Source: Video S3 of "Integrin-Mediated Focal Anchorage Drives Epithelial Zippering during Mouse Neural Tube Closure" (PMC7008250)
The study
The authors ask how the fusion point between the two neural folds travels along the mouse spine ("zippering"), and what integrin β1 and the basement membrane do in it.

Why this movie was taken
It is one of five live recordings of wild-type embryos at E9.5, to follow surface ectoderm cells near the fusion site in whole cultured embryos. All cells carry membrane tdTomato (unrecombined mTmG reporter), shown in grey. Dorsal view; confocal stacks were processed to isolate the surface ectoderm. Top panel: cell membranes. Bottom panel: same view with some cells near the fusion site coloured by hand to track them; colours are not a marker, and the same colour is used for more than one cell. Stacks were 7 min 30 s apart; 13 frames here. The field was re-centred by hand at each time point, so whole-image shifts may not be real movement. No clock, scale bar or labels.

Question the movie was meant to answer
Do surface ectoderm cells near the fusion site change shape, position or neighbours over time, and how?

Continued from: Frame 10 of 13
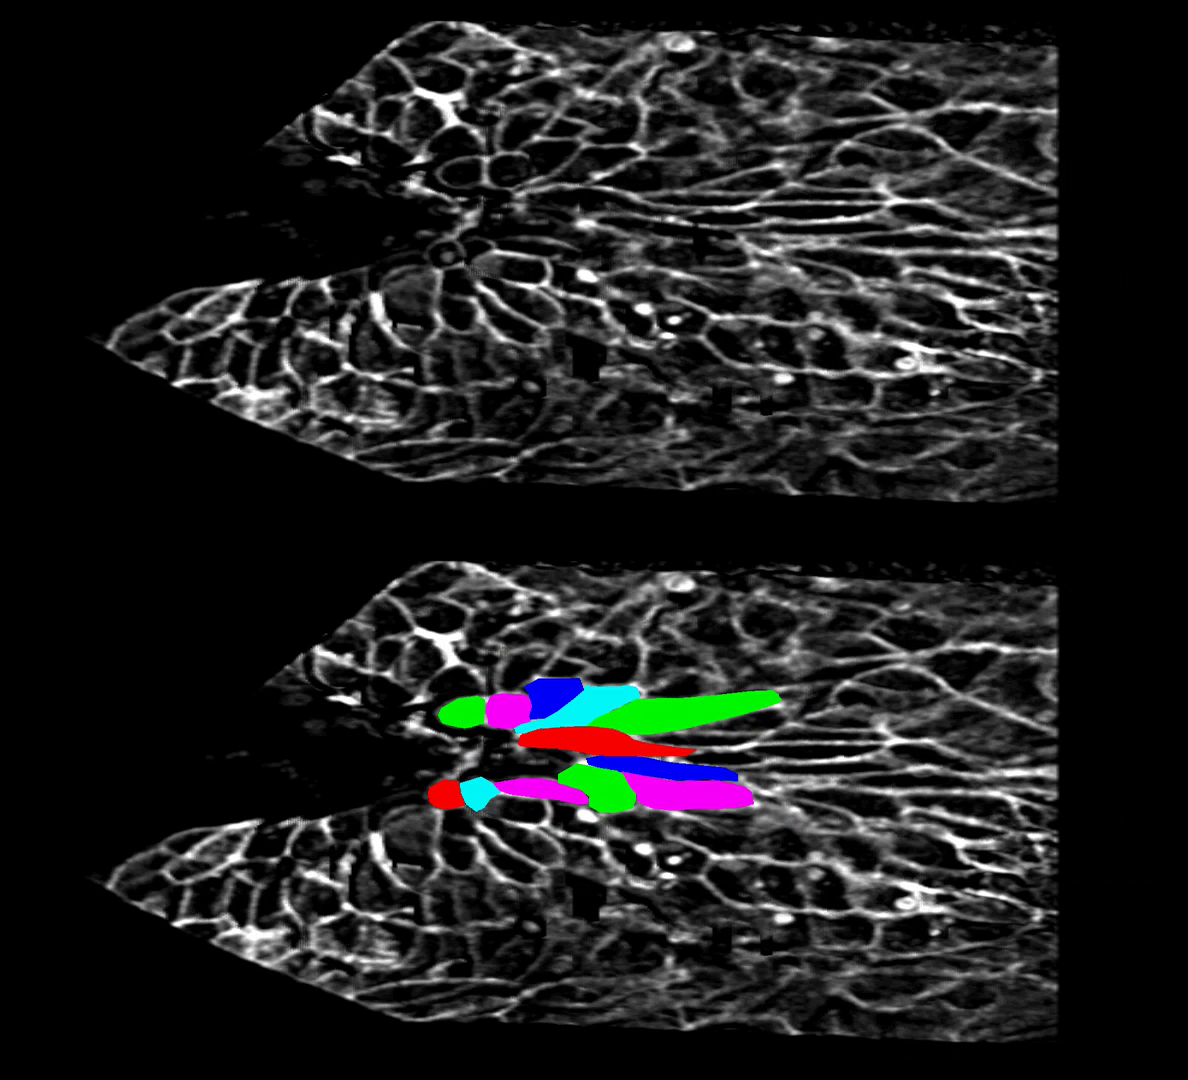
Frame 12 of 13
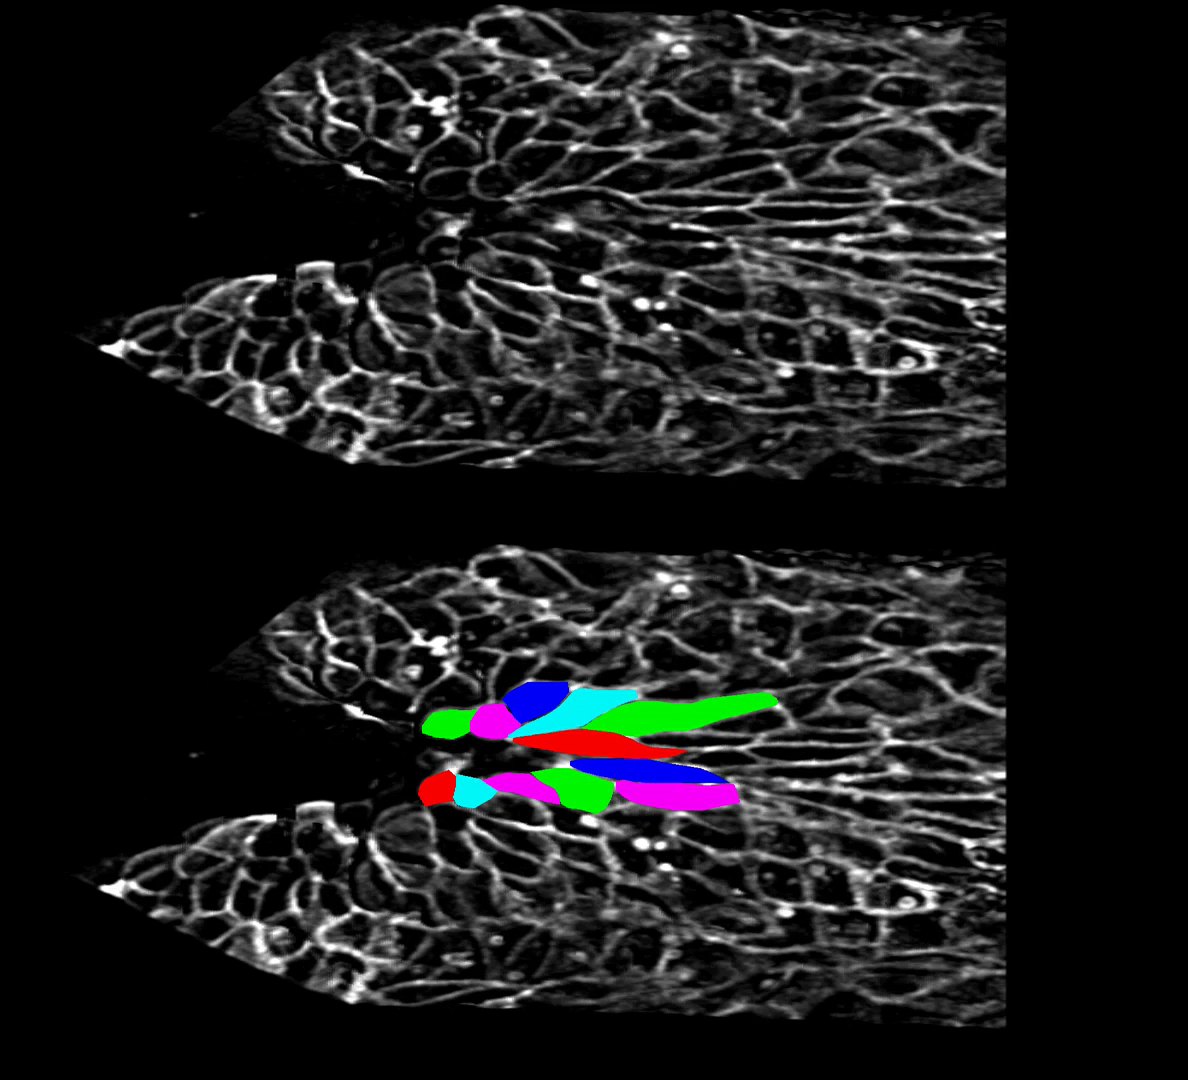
The ectoderm still converges around the fusion point, with fold approach concentrated between the most caudal tracked cells. They come about a fifth closer, mostly in the second half of the interval and from both folds, while the midline cells behind them gain almost no closeness. Bright membrane between the rows shifts caudally by only about a quarter of a cell length, no more than the upper-fold cell beside it, so the zipper's advance past the cells has slowed or paused. The membrane is broken rather than continuous, however, and a changed extraction reveals more of the upper fold.

Strain passes unevenly along the lower-fold row. The narrow rim cell, earlier stretched, shortens by about a fifth because its rear catches up with its front. The compact cell behind it then moves caudally, so the rim cell is probably relaxing or being compressed.

The compact cell outpaces the large midline cell, and their once long, slanted contact becomes very short. That could begin a neighbour exchange, tempering my earlier preference for deformation alone, but separation is not clear and the tracked order holds.

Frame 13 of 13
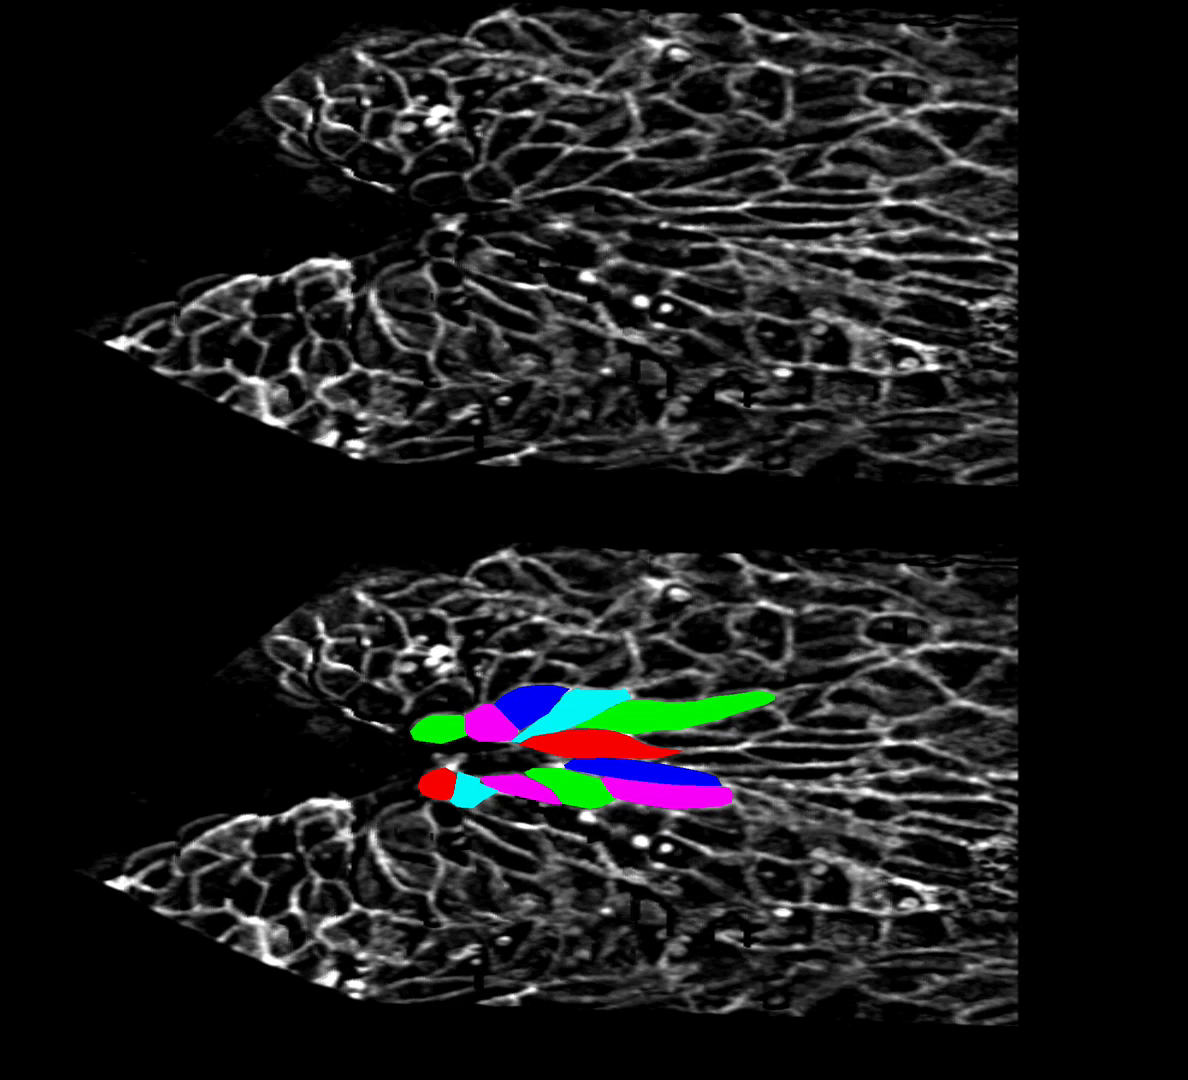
The ectoderm keeps drawing the folds together around the fusion point, and the possible neighbour exchange from the last note does not go through. The large midline cell catches up caudally with the compact lower-fold cell, and their shortened contact lengthens and slants again. That contact was probably under fluctuating strain rather than being dismantled, so joint movement with deformation is again the better reading.

The most caudal tracked cells come roughly a sixth closer, with both folds contributing. The upper one also slides caudally, while its lower-fold counterpart moves almost straight inward. Tracked midline cells follow caudally relative to nearly fixed landmarks over the lower fold.

Across these roughly 90 minutes, all twelve tracked cells keep their order, with no completed exchange seen. Some stretching reversed, but the slender midline cell lengthened after an early dip and the large one ends about half as wide. The join between the folds moved farther caudally than the rim cells beside it, so it passed along the rims as cells from the two sides were brought together. Whether integrin-based anchorage or rim contraction drove this cannot be judged from membranes alone, and a dark cleft still leaves the exact fusion front uncertain.

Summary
The surface ectoderm drew the two neural folds together as a connected sheet while the fusion point moved caudally along their rims. At 0 min, twelve tracked cells formed a wide arc around an open V. By 37.5 min this arc was clearly narrower, and by 52.5 min a curved membrane linked the rims. At 90 min the most caudal tracked cells lay about 70% closer than at the start, with bright membrane between them. This apex membrane moved roughly three rim-cell lengths overall, against about one for the rim cells and about two for the midline cells. The zipper therefore passed the rim cells rather than only carrying them, although a dark cleft obscures the exact front. Closed-spine landmarks stayed nearly fixed, so re-centring alone cannot explain this. Some stretching reversed, but the slender midline cell ended about 30% longer and the large one roughly half as wide. Narrowing of this kind need not mean axial stretching: laser ablation in other embryos argues against directed tension as the cause of elongation (PMC10618430). Actomyosin cables, protrusions and integrin anchorage could supply the force, from other work, but a membrane label does not show which acts here.

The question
Partly answered. Cells changed position clearly: the arc collapsed toward the midline, and its midline part moved caudally (frames 1, 6, 10 and 13). Cells also changed shape, without elongating uniformly; midline cells became slender while several lower-rim cells shortened. The tracked order around the arc persisted, and no completed exchange was clear, but contacts were gained. From frame 3 the thin cell slid along a more caudal upper-fold cell, and from frame 5 the slender midline cell's front lay along the compact lower-fold cell. Recent work proposes that zippering advances through partner exchange between midline cells (PMC13754217); here those cells lie under the blurred bridge, outside the tracked rows, so their exchange is untested. Patchy extraction, hand-drawn outlines, twelve cells and one embryo limit the answer.

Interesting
1. The three most caudal lower-fold cells together span about a third less length by frame 13, whereas the corresponding upper-fold cells do not shorten overall. Most of the loss comes before frame 4, when outlines are least certain, and fold tilt could mimic it. Confidence is low to moderate for the asymmetry and low for its cause. Three-dimensional segmentation with live myosin imaging, followed by laser ablation of each rim, would test whether local rim contraction is responsible.

2. The thin cell below the upper-fold row begins level with its long lateral neighbour but ends well ahead, suggesting shear between midline and lateral ectoderm. Confidence is moderate. Mosaic labelling and strain mapping could measure it; mosaic integrin β1 loss could test whether anchorage sets it.

3. Untracked lower-fold cells fan toward the apex by frame 4 and keep this pattern to the end, resembling one side of the semi-rosette known at the mouse zippering point, which is lost without integrin β1 there (PMC10618430). Confidence is moderate that the fan is real and low that it marks focused force. Tracking its cells in uncropped stacks would show whether each enters the fusion point in turn; ablation at the apex would test whether force holds the pattern.

